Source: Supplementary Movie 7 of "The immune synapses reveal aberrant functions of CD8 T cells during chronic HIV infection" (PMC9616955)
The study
The authors place human CD8 T cells, isolated from the blood of people with and without HIV, on glass-supported planar lipid bilayers that stand in for a target cell surface, and film the contact each cell makes. The bilayer carries two fluorescent ligands: anti-CD3 antibody, which binds the T-cell receptor complex, and ICAM-1, which binds the integrin LFA-1.

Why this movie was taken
It is one of a set of example cells used to describe the contacts that CD8 T cells form. Single panel, confocal overlay: anti-CD3 (Alexa Fluor 488) green, ICAM-1 (Cy5) blue, interference reflection (IRM) red. In IRM, close contact with the bilayer appears dark on a lighter background. Images were taken every 2 min for 30 min (16 frames) at 37 °C with a 60x objective. No clock or scale bar is visible in the frames supplied. The donor's infection status is not stated for this cell.

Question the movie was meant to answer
How do the contact area and the distribution of anti-CD3 and ICAM-1 beneath a T cell change over time on the bilayer?

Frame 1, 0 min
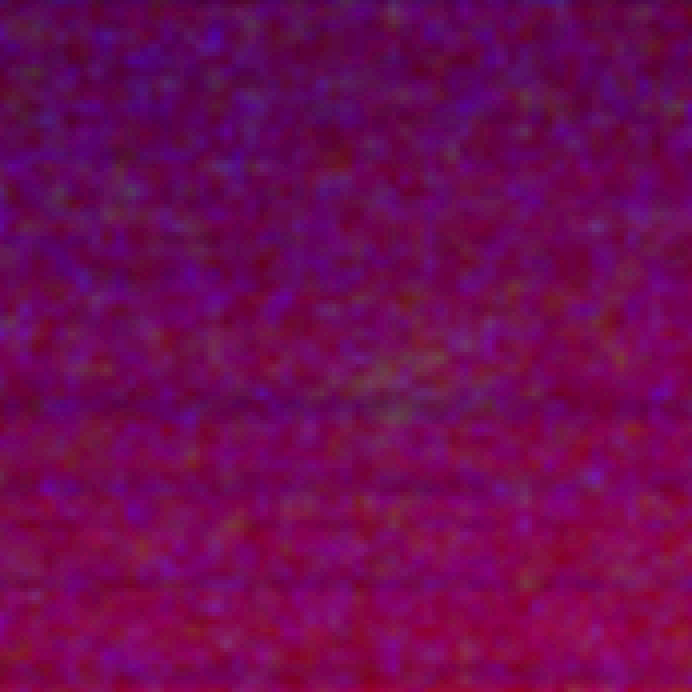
The system is a human CD8 T cell meeting an artificial target surface: a fluid lipid bilayer whose anti-CD3 antibodies engage the T-cell receptor complex and whose ICAM-1 binds the integrin LFA-1. Both ligands can drift in the plane of the membrane, so a T cell that binds them can gather and sort them. In other studies of such bilayers, receptor signalling activates LFA-1 and drives actin-based spreading; receptor microclusters then move inward to a central cluster, while LFA-1 and ICAM-1 form a surrounding ring (PMC3421155). That ring holds the two membranes close where a cytotoxic cell releases perforin and granzymes (PMC7177831). The experiment asks how far, and how stably, this cell builds such a contact.

At this moment the T cell has settled onto the bilayer but has not pressed against it. The interference signal shows no dark footprint, only a gradual brightness gradient that is probably uneven illumination, and ICAM-1 is spread evenly, without a ring or a depleted zone. Anti-CD3 has a faint, diffuse patch near the middle, and a bright-field movie of the same cell shows the rounded cell sitting over exactly that spot. The patch is therefore tied to the cell: either out-of-focus signal from above the bilayer or the first fleeting receptor contacts. Without close contact or captured ICAM-1, this is the pre-adhesion baseline.

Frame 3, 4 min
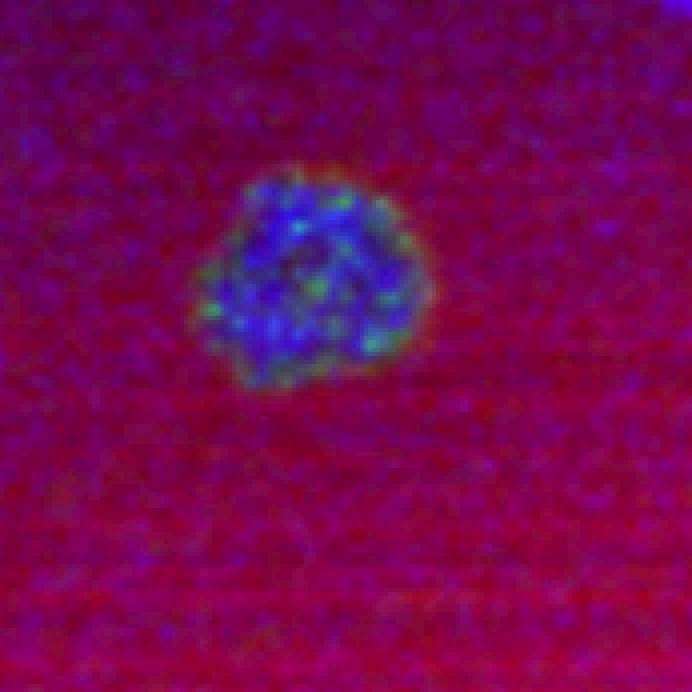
The T cell has landed and spread, going from tentative touch to broad adhesion in about two minutes. At 2 min it held the bilayer at a few small patches rich in anti-CD3; only the one patch where the membrane was already pressed close had gathered a little ICAM-1. By 4 min it has a continuous, slightly lobed footprint, where the loss of interference signal shows membrane pressed close to the bilayer. Receptor engagement ahead of ICAM-1 capture fits receptor triggering that activates LFA-1 and drives actin-based spreading, though neither LFA-1 activation nor actin is imaged here.

The cell is already sorting its ligands. ICAM-1, captured by LFA-1, fills a broad band of the contact but falls off toward the middle, leaving a small ICAM-1-poor hole, and it also stops short of the outer edge. Anti-CD3 occupies both of those zones: puncta, probably receptor microclusters, line the rim, where advancing membrane would meet fresh ligand, and a small cluster sits near the hole. Adhesion and segregation have therefore begun together, although the ICAM-1 band is still uneven and no receptor centre has consolidated.

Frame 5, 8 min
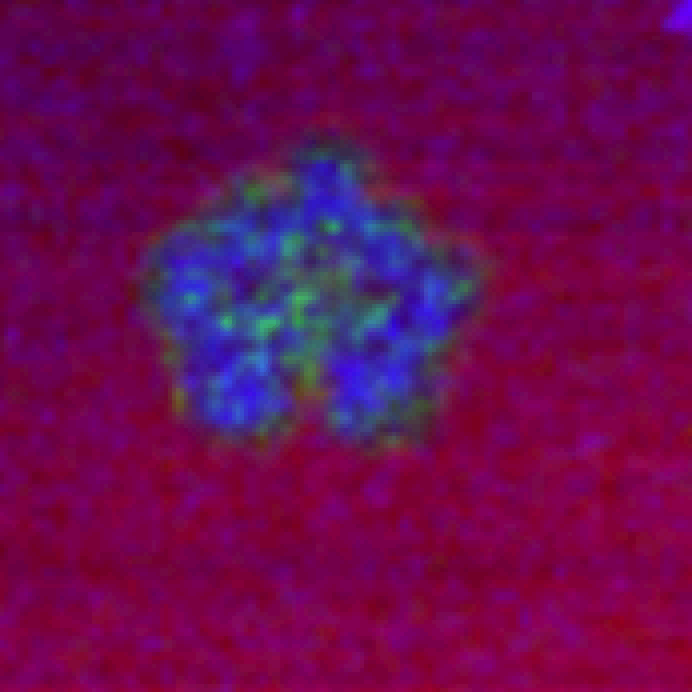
The T cell is still spreading, and its ligand sorting has become clearer. Its footprint has about doubled in area since 4 min. It first pushed out pointed lobes and then filled in between them, giving a five-lobed contact. Local bursts of actin-driven protrusion would produce this unevenness. The deep notch between two lobes is probably a stretch of edge that stalled, since its tip stays close to the earlier margin while the flanks advance.

ICAM-1 has followed the lobes outward, so LFA-1 is capturing ligand over newly covered bilayer, while the ICAM-1-poor middle has widened. ICAM-1 now forms a broad horseshoe, interrupted at the notch, with a thin ICAM-1-poor margin outside it that may be freshly applied lamellipodial membrane. Anti-CD3 has shifted from the rim toward the middle, as an irregular, broken cluster reaching toward the notch, with weaker signal remaining at the edge. Inward transport of receptor microclusters by actin flow fits, but fresh binding at the centre could contribute, because individual puncta cannot be followed at this interval. The ring-like layout is in place early, without a compact centre or closed ring.

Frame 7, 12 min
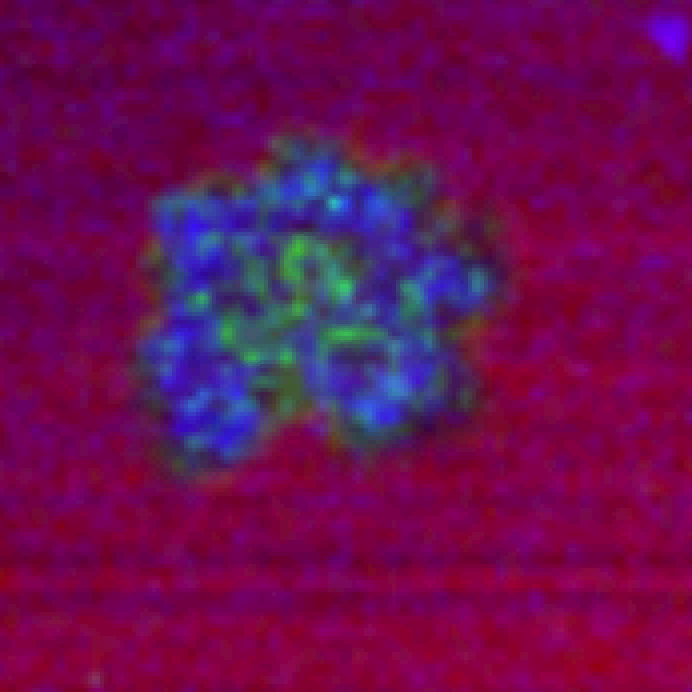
The T cell is still enlarging its contact, but more slowly, and it is increasingly remodelling its edge. Its footprint has grown by roughly a quarter since 8 min, against a doubling in the four minutes before, and its edge now withdraws in places as well as advancing. The two lobes beside the notch have moved apart. A second indentation cut into the neighbouring margin by 10 min and had partly filled by 12 min. Some outer flaps press close to the bilayer but hold little ICAM-1, perhaps because that membrane is newly applied or its LFA-1 bonds have released.

Anti-CD3 brightened into separate central puncta by 10 min, then took on short bars and arcs around small ICAM-1-poor gaps. Microclusters merging or being drawn along actin structures could produce this. The summed anti-CD3 signal keeps climbing, whereas summed ICAM-1 levels off from 10 min, so receptor engagement is outlasting the build-up of adhesion ligand. The ICAM-1 horseshoe has sharpened as its middle cleared, but it stays open at the notch, where anti-CD3 reaches the edge. The contact is better segregated, but its centre remains fragmented and its adhesion ring incomplete.

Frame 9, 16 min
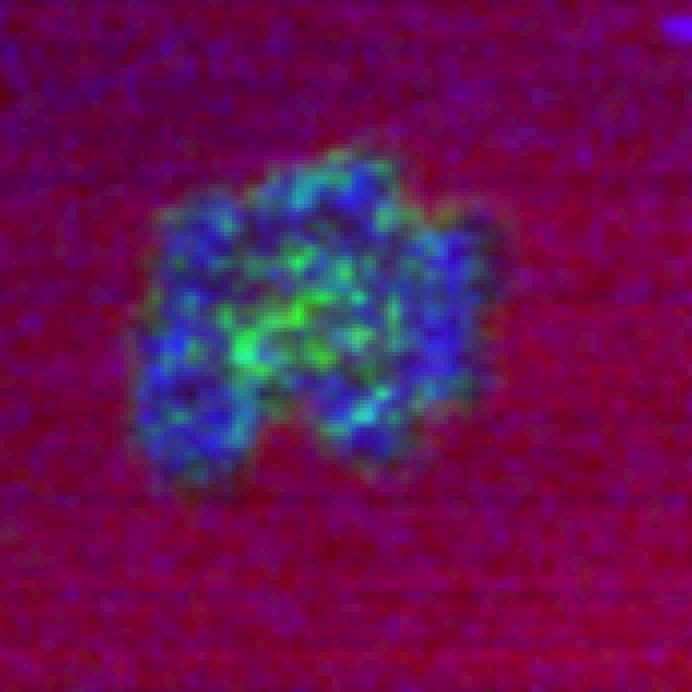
The T cell has stopped enlarging its contact and reaches a sharp ligand separation, then begins to lose it. By 14 min ICAM-1 had drawn into its cleanest ring so far, a nearly continuous band around a cleared middle holding the brightest anti-CD3. By 16 min ICAM-1 had reappeared inside the ring, mainly on the side away from the left-hand lobe, and overlapped more of the receptor clusters. LFA-1 re-engaging ligand between clusters would do this; the ring is evidently not a fixed barrier.

Centrally, anti-CD3 has brightened and gone from separate arcs and bars to a partly connected, branched band beside the notch. Microclusters merging under inward actin flow would explain the joining. Redistribution alone does not explain the brightening, because the summed anti-CD3 signal rose by nearly a fifth while the area held, so the cell is probably still capturing antibody; puncta near the margin at 14 min suggest where.

The edge keeps moving locally. By 14 min the cell had filled the indentations in the flank opposite the left-hand lobe, but by 16 min it had opened a new cleft between that flank and the upper lobe. ICAM-1 now occupies more of the flank where flaps were ICAM-1-poor, favouring newly applied membrane that LFA-1 later populated over bond release there. The old notch persists.

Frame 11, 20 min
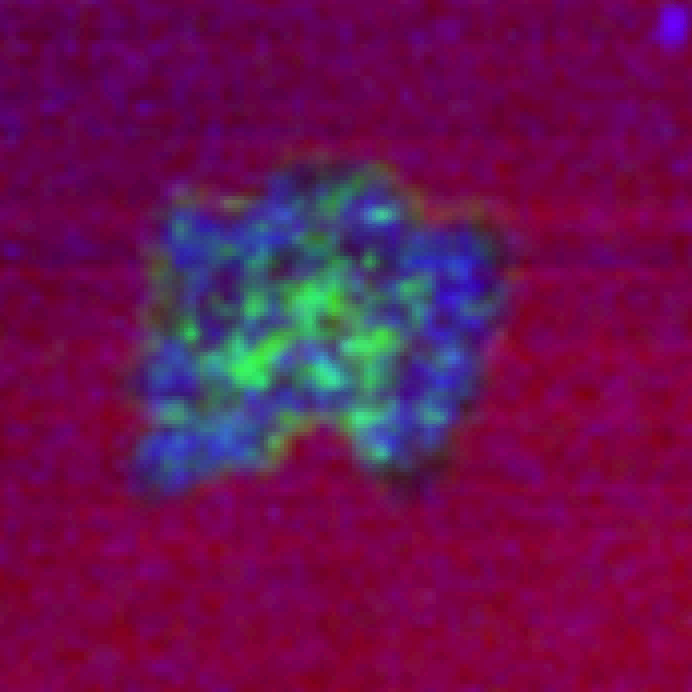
The T cell is keeping its contact area roughly constant while it rearranges the receptors inside. The branched anti-CD3 band did not simply consolidate: by 18 min it had split into separate patches, and by 20 min these had given way to larger, brighter clumps arching over the notch. Receptor clusters are therefore being broken up and regathered. Shifting actin flow is a likely cause, and because summed anti-CD3 rose again at nearly constant area, new binding probably adds to the brightness. Peripheral anti-CD3 puncta persist, so the cell has not cleared its receptors from the edge.

The margin is still turning over locally. The cell filled the indentation between its lower central lobe and the neighbouring flank by 18 min, while the notch shifted toward that lobe as the opposite lobe's inner side advanced. The filled lobe's tip is close to the bilayer but ICAM-1-poor, as expected for newly applied membrane.

The adhesion ring has also changed its gaps. At 18 min ICAM-1 formed an arc along the left-hand side and a broad mass, mixed with anti-CD3, on the other. By 20 min it lines much of the notch as well, partly bridging the old opening, and is instead weakest at stretches of the upper margin. The cell is still accumulating receptors in the middle without a compact centre or sealed adhesion ring.

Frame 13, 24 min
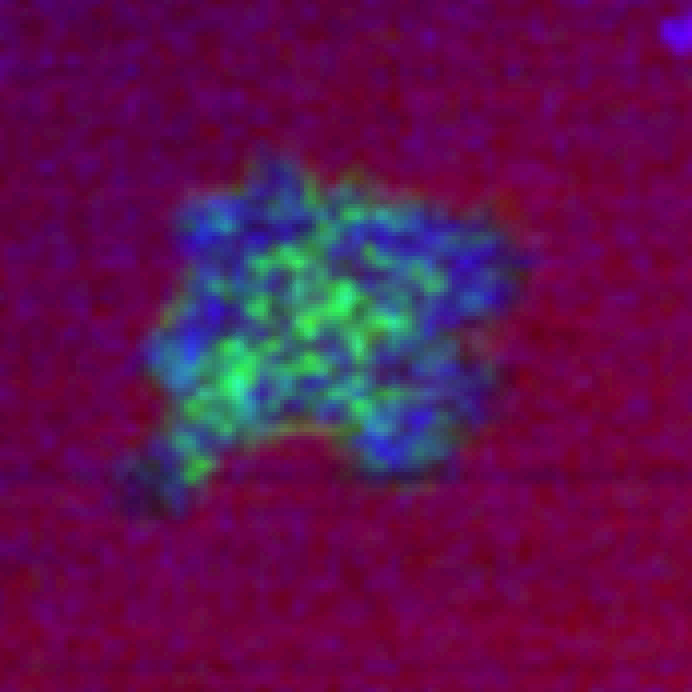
The T cell is reworking its receptor clusters without settling them into a centre. By 22 min the anti-CD3 clumps had drawn into a narrower, brighter arc over the notch, but by 24 min the cell had spread this signal into a wider mesh enclosing small ICAM-1 patches, with a branch running into the left-hand lower lobe. ICAM-1 has correspondingly come back across the middle of the contact, blurring the ring. Shifting actin flow could remodel the clusters this way, though ligand release and fresh binding may contribute. Consolidation at this stage is therefore reversible.

The edge has become more uneven without a net change in area. The cell filled indentations along its upper margin by 22 min, then by 24 min pushed a pointed protrusion out of that margin and opened a deep cleft in the flank opposite the left-hand lower lobe. That lower lobe narrowed to a stalk as its flanks withdrew, while its tip reached slightly farther out, close to the bilayer but ICAM-1-poor. Local retraction beside a fresh protrusion is likely; a developing trailing tail is possible, but the contact has not clearly moved away from it. The notch broadened into a smooth arch, and ICAM-1 remains patchy around an unsealed periphery.

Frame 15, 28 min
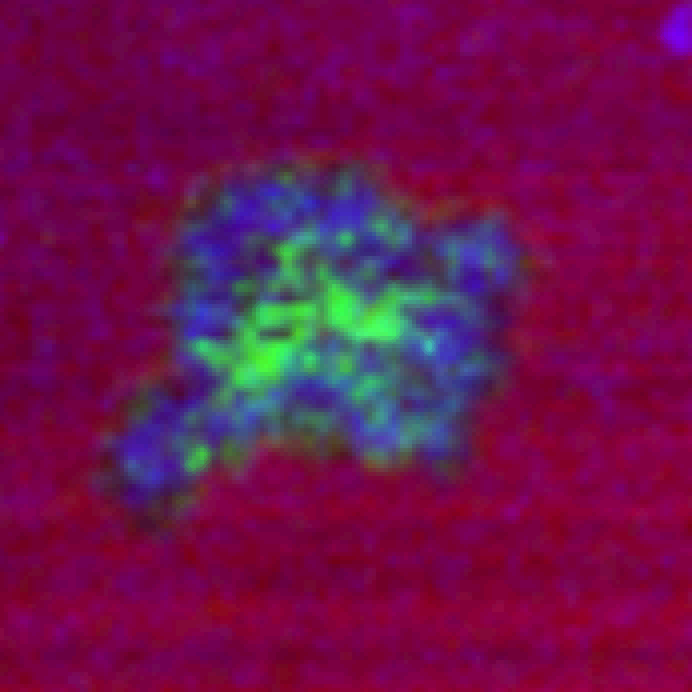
The T cell is gathering its receptors again, and this time they are better separated from its integrin ligand. By 26 min the anti-CD3 mesh had begun merging into two main patches. By 28 min these formed a brighter, ragged band across the middle, largely without ICAM-1, and the branch into the left-hand lower lobe had thinned away. Inward actin flow could draw clusters together like this, with new binding adding signal. One anti-CD3 punctum in that lobe has stayed in place since 24 min, so transport is not uniform; it may be weakly coupled to the flow or locally anchored.

That lobe has widened and its once ICAM-1-poor tip now holds ICAM-1, which favours renewed protrusion and LFA-1 engagement over a trailing tail. The notch sharpened by 26 min, then partly filled with close, ICAM-1-poor membrane. The cell also rounded its upper margin but kept a cleft beside the far upper lobe. ICAM-1 remains peripheral and patchy, so sorting has improved without producing a compact centre or clean ring.

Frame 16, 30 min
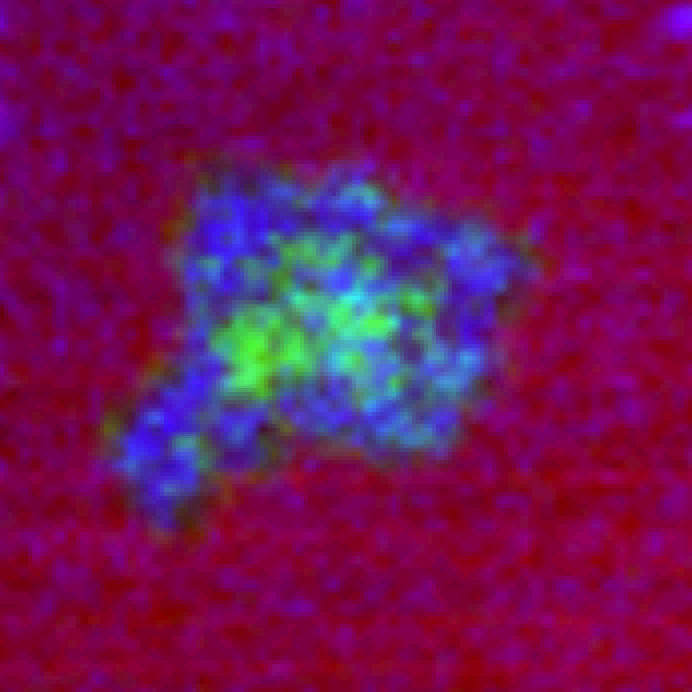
The T cell ends the recording still remodelling, and the separation it reached at 28 min has partly come undone. Its anti-CD3 band has split into two domains: a compact, ICAM-1-poor patch toward the left-hand lower lobe, and a looser group on the other side that now overlaps ICAM-1, with a weaker arc above. The two domains together are about as large as the band was, so the receptors have stayed clustered rather than dispersed. Shifting actin flow could break up the band while LFA-1 engages ligand between the receptor clusters. The anti-CD3 cluster in the lower lobe is still near its earlier place but clearly dimmer, so receptors there are neither swept promptly to the middle nor held at full strength.

ICAM-1 looks brighter everywhere in this frame, but its background noise has risen in the same proportion, so the overall rise is an imaging change, not new adhesion. Relative to the rest of the contact, ICAM-1 has increased in that lobe, including its tip, again suggesting that LFA-1 engagement follows protrusion. The cell filled most of the cleft by the far upper lobe but indented its upper margin. After 30 min, it holds a broad, adherent contact of roughly steady area, without a single stable receptor centre or a clean ICAM-1 ring.

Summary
A CD8 T cell reads a target surface through its receptor complex and holds on through LFA-1; here mobile anti-CD3 and ICAM-1 report where each has engaged. At 0 min the cell sat over the bilayer without close contact. It touched down at small patches at 2 min, had a continuous footprint by 4 min, about doubled it by 8 min as lobes advanced, and added roughly another quarter by 12 min. Afterward the area stayed within about a tenth of that while the edge kept advancing and withdrawing locally.

Sorting began with spreading. ICAM-1 already thinned toward the centre at 4 min, formed a broad horseshoe open at a notch by 8 min, and drew into its cleanest ring at 14 min. It then re-entered the middle (16 to 26 min), cleared again at 28 min and partly returned at 30 min. Anti-CD3 went from rim and central puncta at 4 min to a broken central cluster at 8 min and a branched band at 16 min, spread into a mesh at 24 min, regathered at 28 min, and split into two large domains by 30 min. Through these reversals small clusters still fused into larger ones. Actin flow probably drives this, as in other T-cell contacts, but actin was not imaged. The cell adhered stably with several receptor clusters among ICAM-1, a multifocal contact, without a single receptor centre or a sealed ring.

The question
The contact area rises from nothing to a broad footprint between 0 and 8 min, grows about a quarter more by 12 min, and then holds roughly steady while its outline changes. Summed anti-CD3 signal keeps rising long after area levels off, by nearly half from 12 to 28 min, so the cell probably goes on capturing antibody as well as moving it; its brightest clusters also become larger and more central. Summed ICAM-1 levels off by 10 min and stays enriched in a band inside an ICAM-1-poor margin, with shifting gaps and persistent overlap with anti-CD3.

The movie answers the question clearly for this cell, but only partly overall. Another cell in the same study, on the same two ligands, gathered one compact anti-CD3 centre free of ICAM-1 within about 16 to 18 min of touching down, so the bilayer permits a mature synapse and this cell took another course. There is no scale bar, cluster paths are lost between 2 min frames, ICAM-1 brightness at 30 min cannot be compared with earlier frames, and one cell of unstated donor status cannot represent a group.

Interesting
First, segregation reverses. ICAM-1 is best excluded from the receptor clusters at 14 and 28 min and mixes back in between. The cell may lack steady, symmetric inward actin flow: in other primary T cells about 40% of motile receptors move outward, carried by actin waves (PMC12936205), and reducing myosin IIA lets microclusters dissipate before they form a centre (PMC3421155). I am confident of the rearrangement, but not its cause. Imaging actin every few seconds, with and without Arp2/3 or myosin II inhibition, would test this.

Second, ICAM-1 appears late in some newly applied flaps, such as the left-hand lower lobe's tip between 24 and 30 min, and the outermost margin is ICAM-1-poor throughout. Membrane apposition may precede LFA-1 engagement. I am moderately sure; faster imaging with a Fab against active LFA-1 could separate activation delay from slow ligand supply.

Third, one notch persisted from 6 min and its membrane filled in only late (28 to 30 min). ICAM-1 was interrupted there until about 20 min, when it lined much of the notch and other gaps opened elsewhere. The seal may therefore leak at changing places. Whether that matters is speculative; imaging actin and perforin release, and checking many cells, would show it.

